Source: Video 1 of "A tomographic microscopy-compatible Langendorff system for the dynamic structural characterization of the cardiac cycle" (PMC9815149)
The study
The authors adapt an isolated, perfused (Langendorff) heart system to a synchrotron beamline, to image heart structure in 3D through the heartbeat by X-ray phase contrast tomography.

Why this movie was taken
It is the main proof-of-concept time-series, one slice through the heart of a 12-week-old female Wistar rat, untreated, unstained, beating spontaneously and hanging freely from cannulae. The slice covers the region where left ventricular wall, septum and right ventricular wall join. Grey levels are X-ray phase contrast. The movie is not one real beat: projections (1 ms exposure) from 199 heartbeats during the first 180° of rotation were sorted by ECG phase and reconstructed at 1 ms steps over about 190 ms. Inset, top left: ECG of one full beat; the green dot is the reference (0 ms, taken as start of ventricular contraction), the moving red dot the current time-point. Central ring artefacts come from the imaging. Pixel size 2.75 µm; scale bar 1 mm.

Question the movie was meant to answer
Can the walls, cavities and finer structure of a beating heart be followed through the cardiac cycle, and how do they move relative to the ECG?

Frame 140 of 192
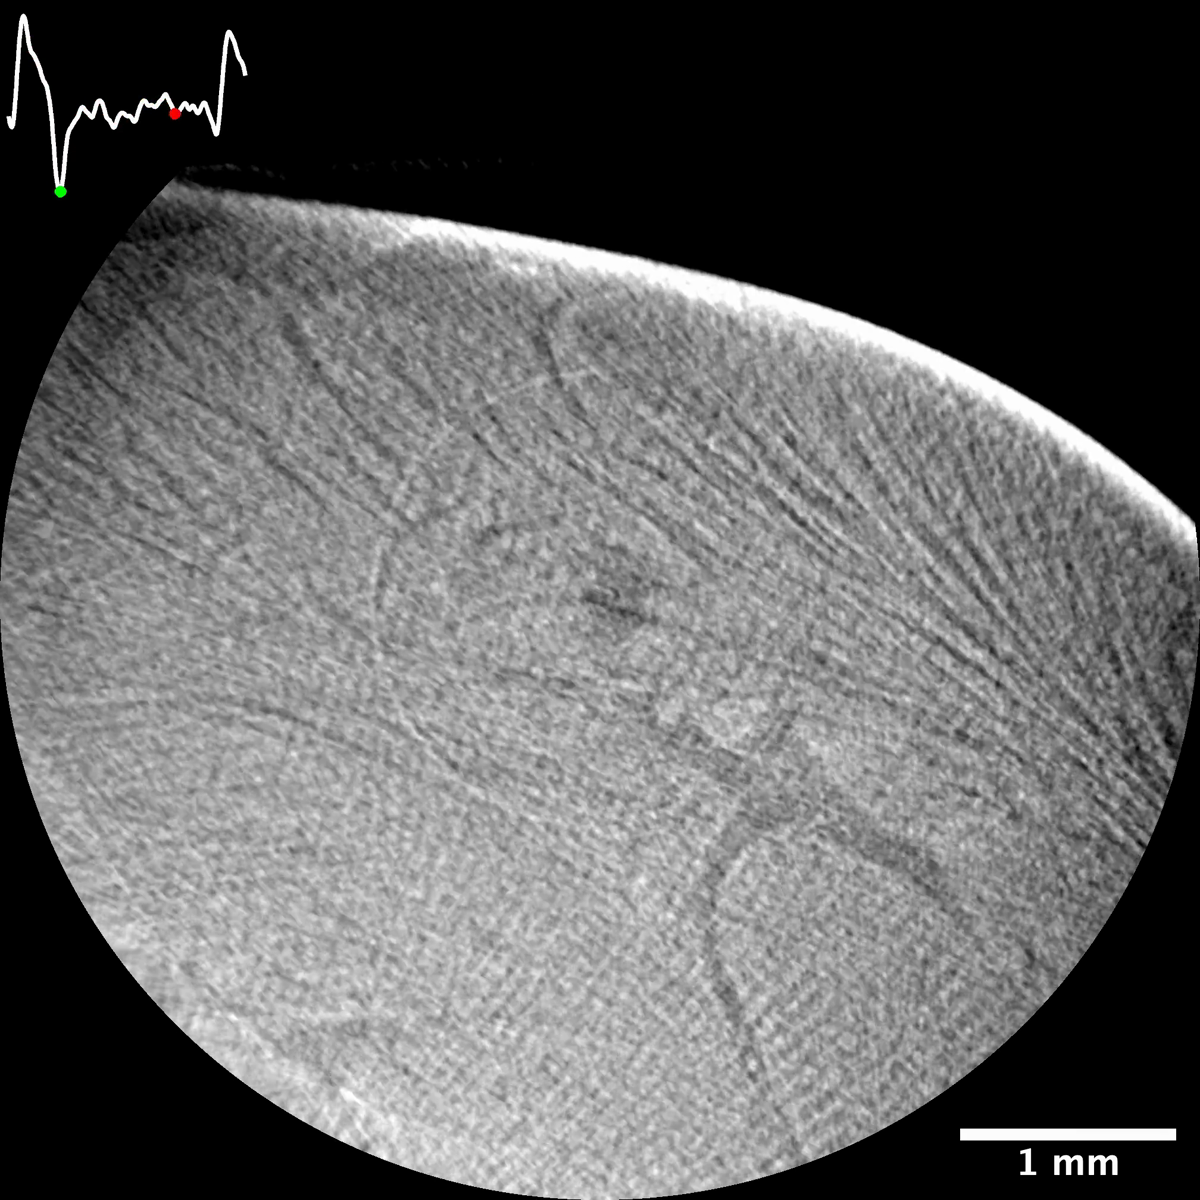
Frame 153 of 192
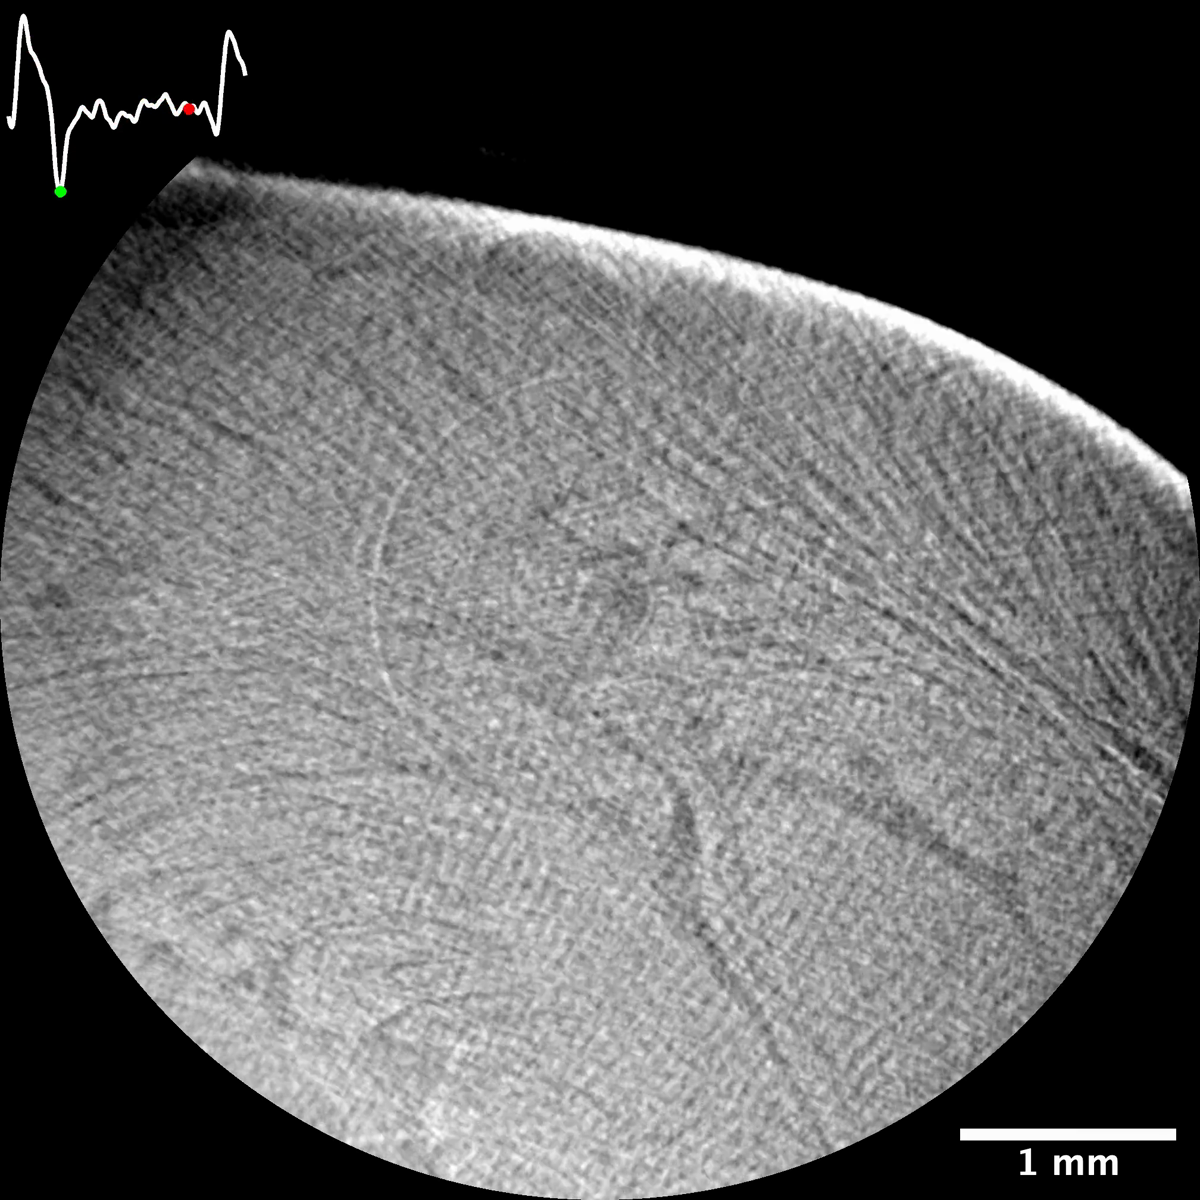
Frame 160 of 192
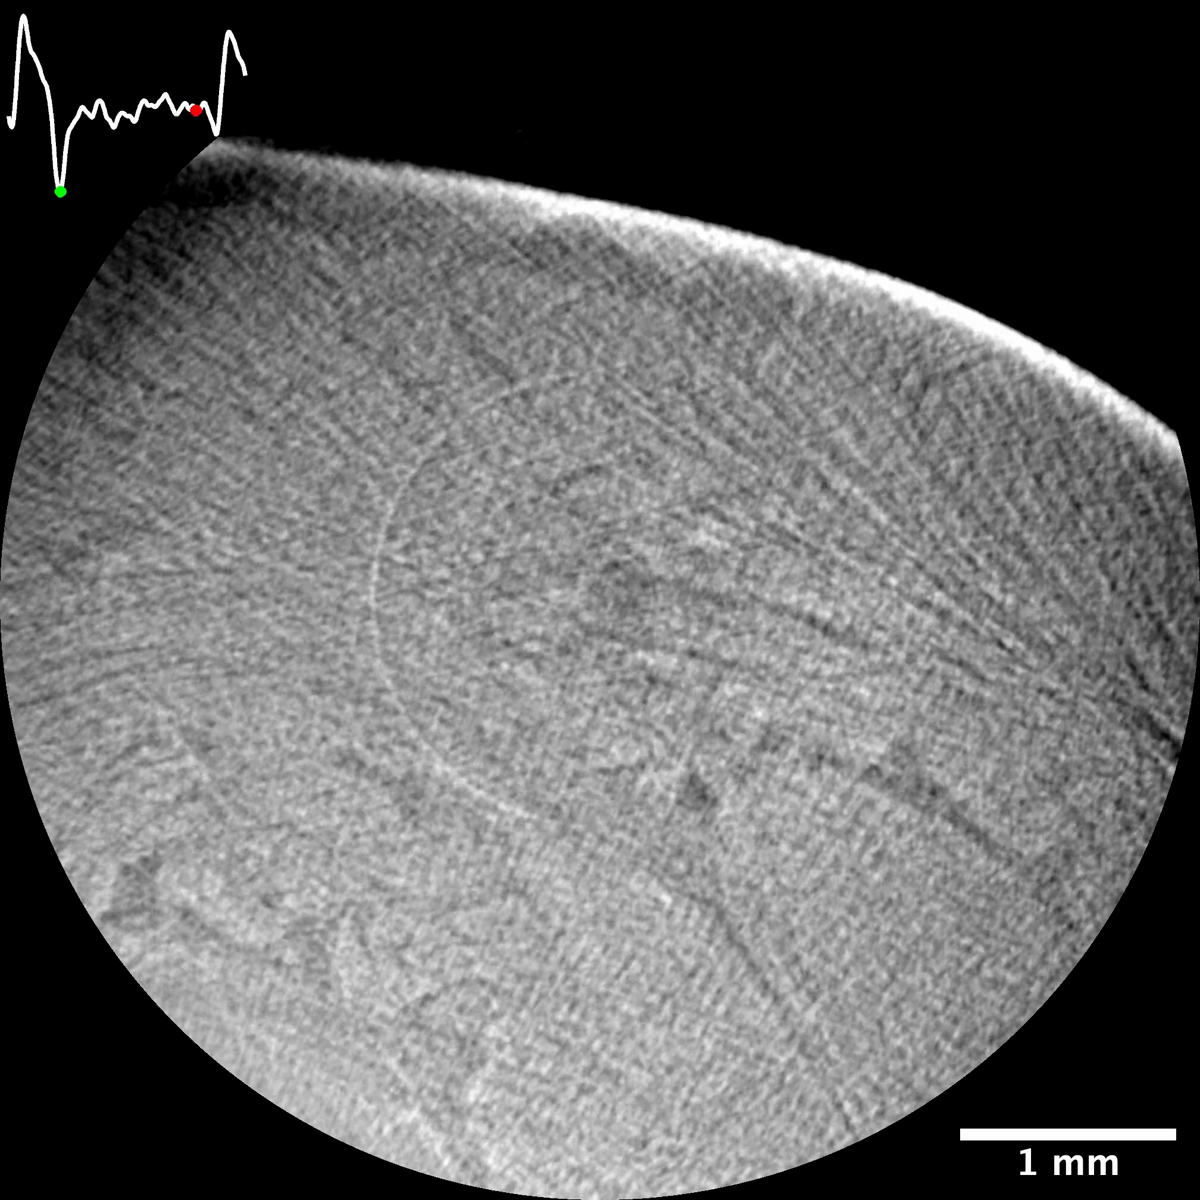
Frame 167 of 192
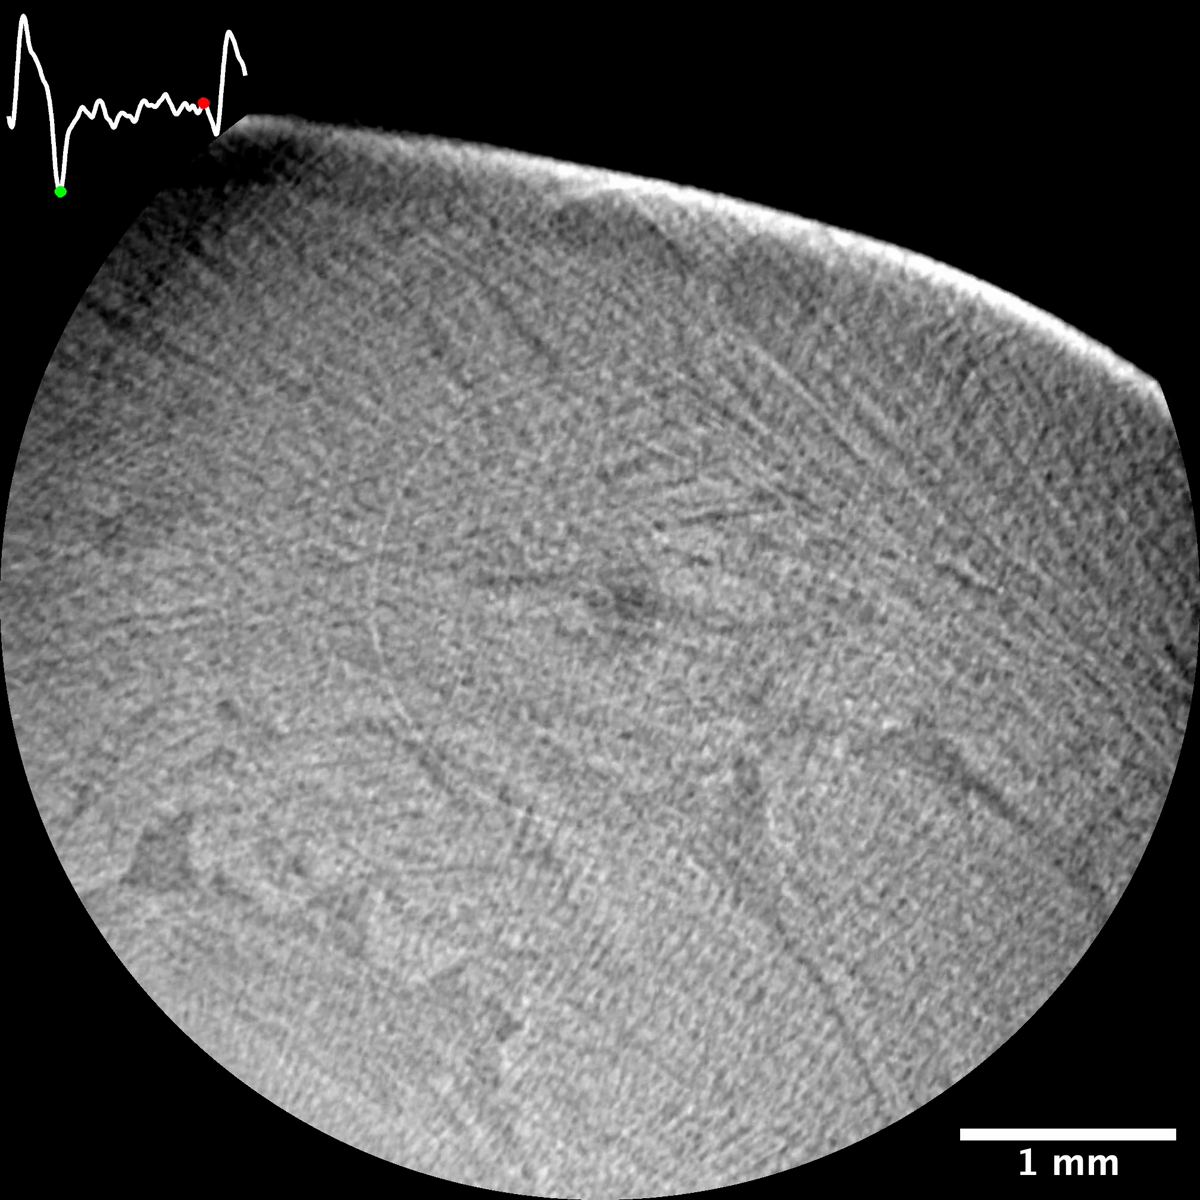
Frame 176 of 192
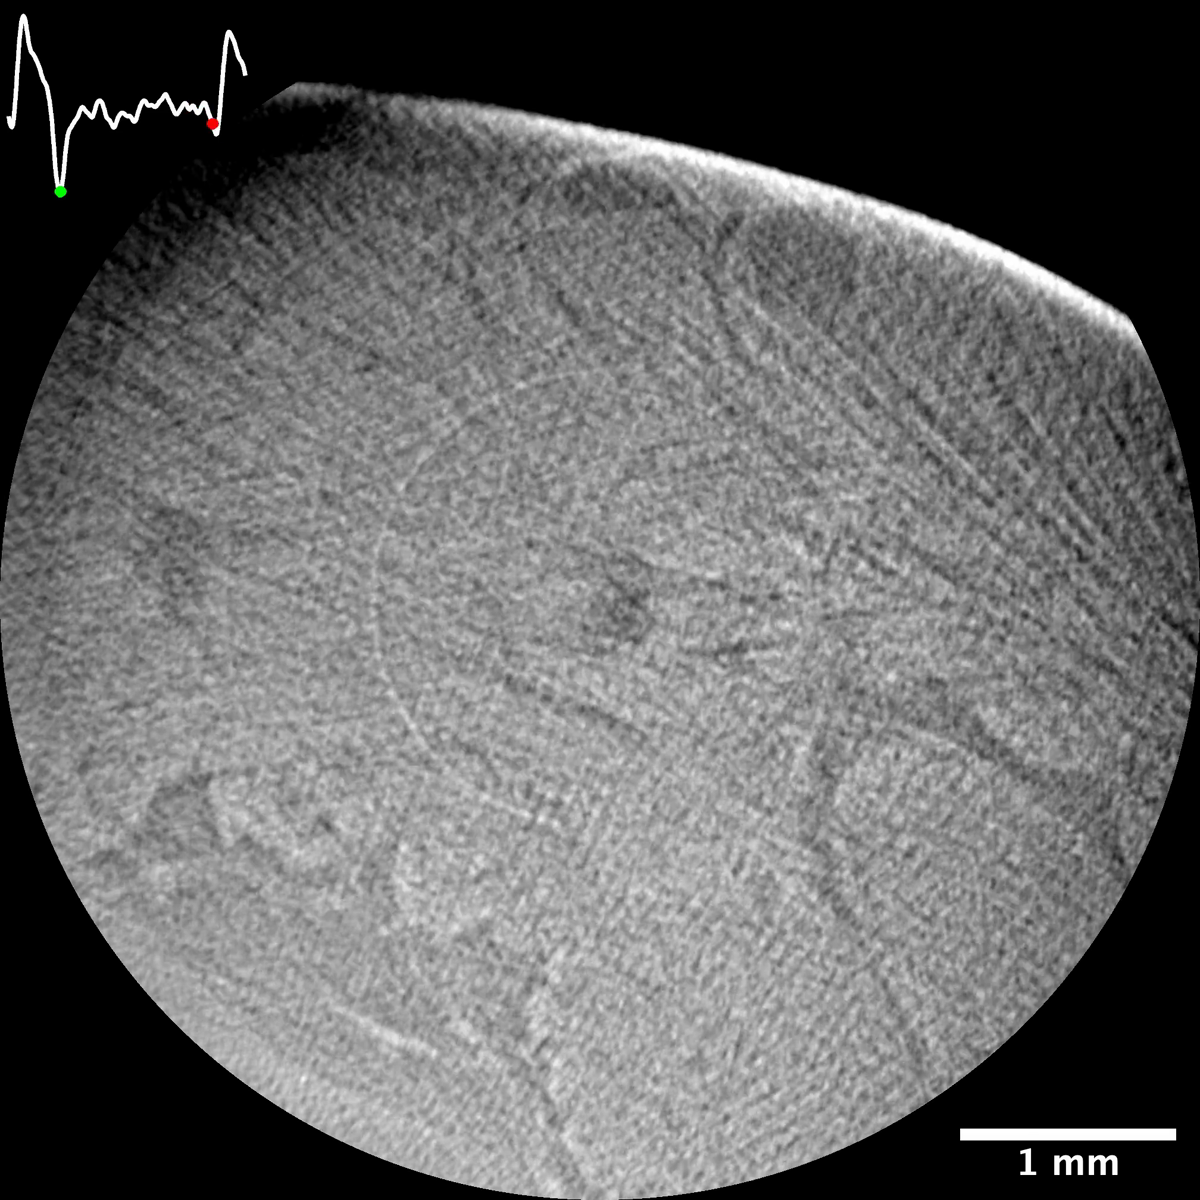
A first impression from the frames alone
The second outward wave may be an atrial kick, with a small ECG bump near frame 131 as a possible P wave. Frames: the left epicardium rests at about frames 120-140. Both sides then restart outward together, go faster than in early relaxation, and keep moving until the sharp ECG peak at frame 191. There is almost no rest at end-diastole. The largest bump on the low baseline lies near frame 131, roughly 45-50 ms before the next sharp complex starts (about frame 178) and just before the second wave. Established: atrial activation precedes ventricular activation by about this long in rats, and atrial contraction produces late filling. Inference: if the bump is the P wave, the wave is atrial filling or atrial recoil of the hanging heart, even though a Langendorff heart has no normal preload. The sharp peak would then be ventricular, which weakens my earlier idea that it is atrial. The bump is small and could be noise, and the inset shows one beat only.

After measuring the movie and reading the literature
Late outward motion looks like heart swing
In one hanging, perfused rat heart a second outward movement late in the beat is real, but for most of it the imaged tissue shifts almost without changing shape, which fits swinging on the cannulae better than an atrial kick, and the small ECG bump proposed as a P wave cannot be told apart from the ripple around it.

A heart that relaxes, pauses and then moves outward again just before the next beat suggests an atrial kick. The first reader saw this in a rat heart hanging from aortic and left atrial cannulae, and proposed an ECG bump at frame 131 as the P wave. Atrial motion, atrial electrograms, the averaged ECG and cavity volumes are not in the data, so no cause can be proved here.

The movement is real. In 5 of 5 epicardial columns outward motion slows around frames 120-142, then resumes for 163-172 pixels (about 0.77 mm), faster than in early relaxation, until the sharp ECG peak. Video 2 shows it too, but it is the same dataset, so this is one heart.

The proposed P wave is not supported. It is one of eight baseline bumps and no more prominent than that at frame 68. A 50 Hz fit that ignores frames 120-142 predicts a crest exactly at 131. That the ripple is mains hum is likely but unproven: the fit beats one noise model (p = 0.0005), not a more flexible one (p = 0.11). In Figure 2 no distinct P is visible between the broad hump and the next sharp peak. That sharp peak is a better atrial candidate, since one electrode sat on the left atrial cannula, the authors assign the later negative deflection to the ventricle, and the 36-40 ms gap is nearer a rat PR interval than a rat QRS. If so, the wave ends, rather than begins, at atrial activation. This is inference.

The mechanics favour swinging. During frames 156-191, most of the wave, area strain is +0.8% [-0.2, 1.7] in the main slice and -0.1% [-1.0, 0.8] in the reslice. The reslice does register contraction (-13%) and recovery (+13.6% in frames 120-156). Several results limit this. The main slice shows no net systolic strain, so it is a weak control. Frames 142-156 do deform, by -3.5% and +4.0%. The motion looks oscillatory, with a 76-82 ms period, but for only 1.5 cycles and without clear decay. The right ventricular cleft opens late, which may be filling or a changing plane of section.

The best account is swing or rebound of the hanging heart (about 58%), with passive relaxation or filling next (24%). The paper already says the motion mixes contraction and swinging; what it lacks is the two-phase time course. An atrial tug or kick remains possible. The finding is chiefly a caution against reading wall position in this movie as filling.

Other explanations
1. Passive late relaxation or filling (about 24%). For: strain still recovering in frames 142-156; RV cleft opens in frames 162-191; the paper describes relaxation up to about 150 ms and slow cavity opening. Against: near-zero area strain in frames 156-191. The cleft is also wide at frame 142, narrow at 156-162 and wide again at 191, as a changing plane of section would give.

2. Atrial kick filling the ventricles (about 5%). For: restart at about 142 would suit a P wave at 131. AV valves of an isolated retrogradely perfused mouse heart do open in diastole, so filling is possible. Against: the bump cannot be separated from ripple. A 50 Hz fit made WITHOUT frames 120-142 predicts a crest at frame 131, and the remaining 8.5 px at 131 is smaller than the largest residual elsewhere (11.6 px). The sharp positive peak is the better P candidate and comes at the END of the wave: one electrode is on the left atrial cannula, the authors assign the large negative deflection to the ventricle, and peak-to-trough is about 36-40 ms, nearer rat PR (54.7 ± 5.3; 40 [33-50] ms quoted) than rat QRS (about 18 ms). This identification is inference.

3. Atrial contraction tugging the heart rigidly (about 8%). Not excluded by low strain; same ECG argument against.

4. Gating or reconstruction artefact (about 5%). For: fixed offsets, jump at 32-33. Against: smooth 0.77 mm motion, seen in the reslice, and the cycle closes.

On the ripple itself: 50 Hz mains is likely but NOT proven. Best fit 51 Hz, R2 0.405; p = 0.0005 against AR(1) noise but p = 0.11 against AR(2) noise; slower terms at 15-20 Hz fit nearly as well (R2 0.32-0.36), and the spacing breaks after frame 149.

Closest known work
Nearest: PMC9815149 (source, opened in full): same heart and movie; already names swinging as part of the motion and slow relaxation. Left as new: only the measured two-phase time course and the near-zero area strain in frames 156-191, a descriptive detail in 1 heart.
PMC6148063 (passages opened): 4D imaging of isolated beating mouse heart; aortic valve held shut, AV valves open in diastole; 10 ms frames, no two-phase late motion in the passages read.
PMC11879942 (passages opened): rat early and atrial filling waves separate or fuse with heart rate; intact anaesthetised rats with normal venous return, not a hanging heart. Late atrial filling is thus already known in rats.
PMC5822908 (passages opened): Wistar rat PR and QRS values; in-vivo leads, not cannula electrodes.
PMC6224482 (passages opened): motion tracking of contracting isolated hearts; this late wave not reported in the passages read.

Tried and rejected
Columns 350 and 450 were dropped: corrupted by the ECG inset and faint rim.
Rigid translation plus surface slope predicts net Video 2 edge motion in frames 146-191 (156 vs 155 px) but its time course correlates only at r = 0.45, and it fails in frames 120-146 (38 predicted, 4 observed); not used as proof.
Rigid-motion energy fraction was dropped as main evidence, because it is also high in systole.
The claim that the bump is certainly mains hum was narrowed after the AR(2) test gave p = 0.11.
The edge pause is not rest of the tissue in Video 2: about 83 px downward tissue motion in frames 120-146 while the edge moves 4 px.

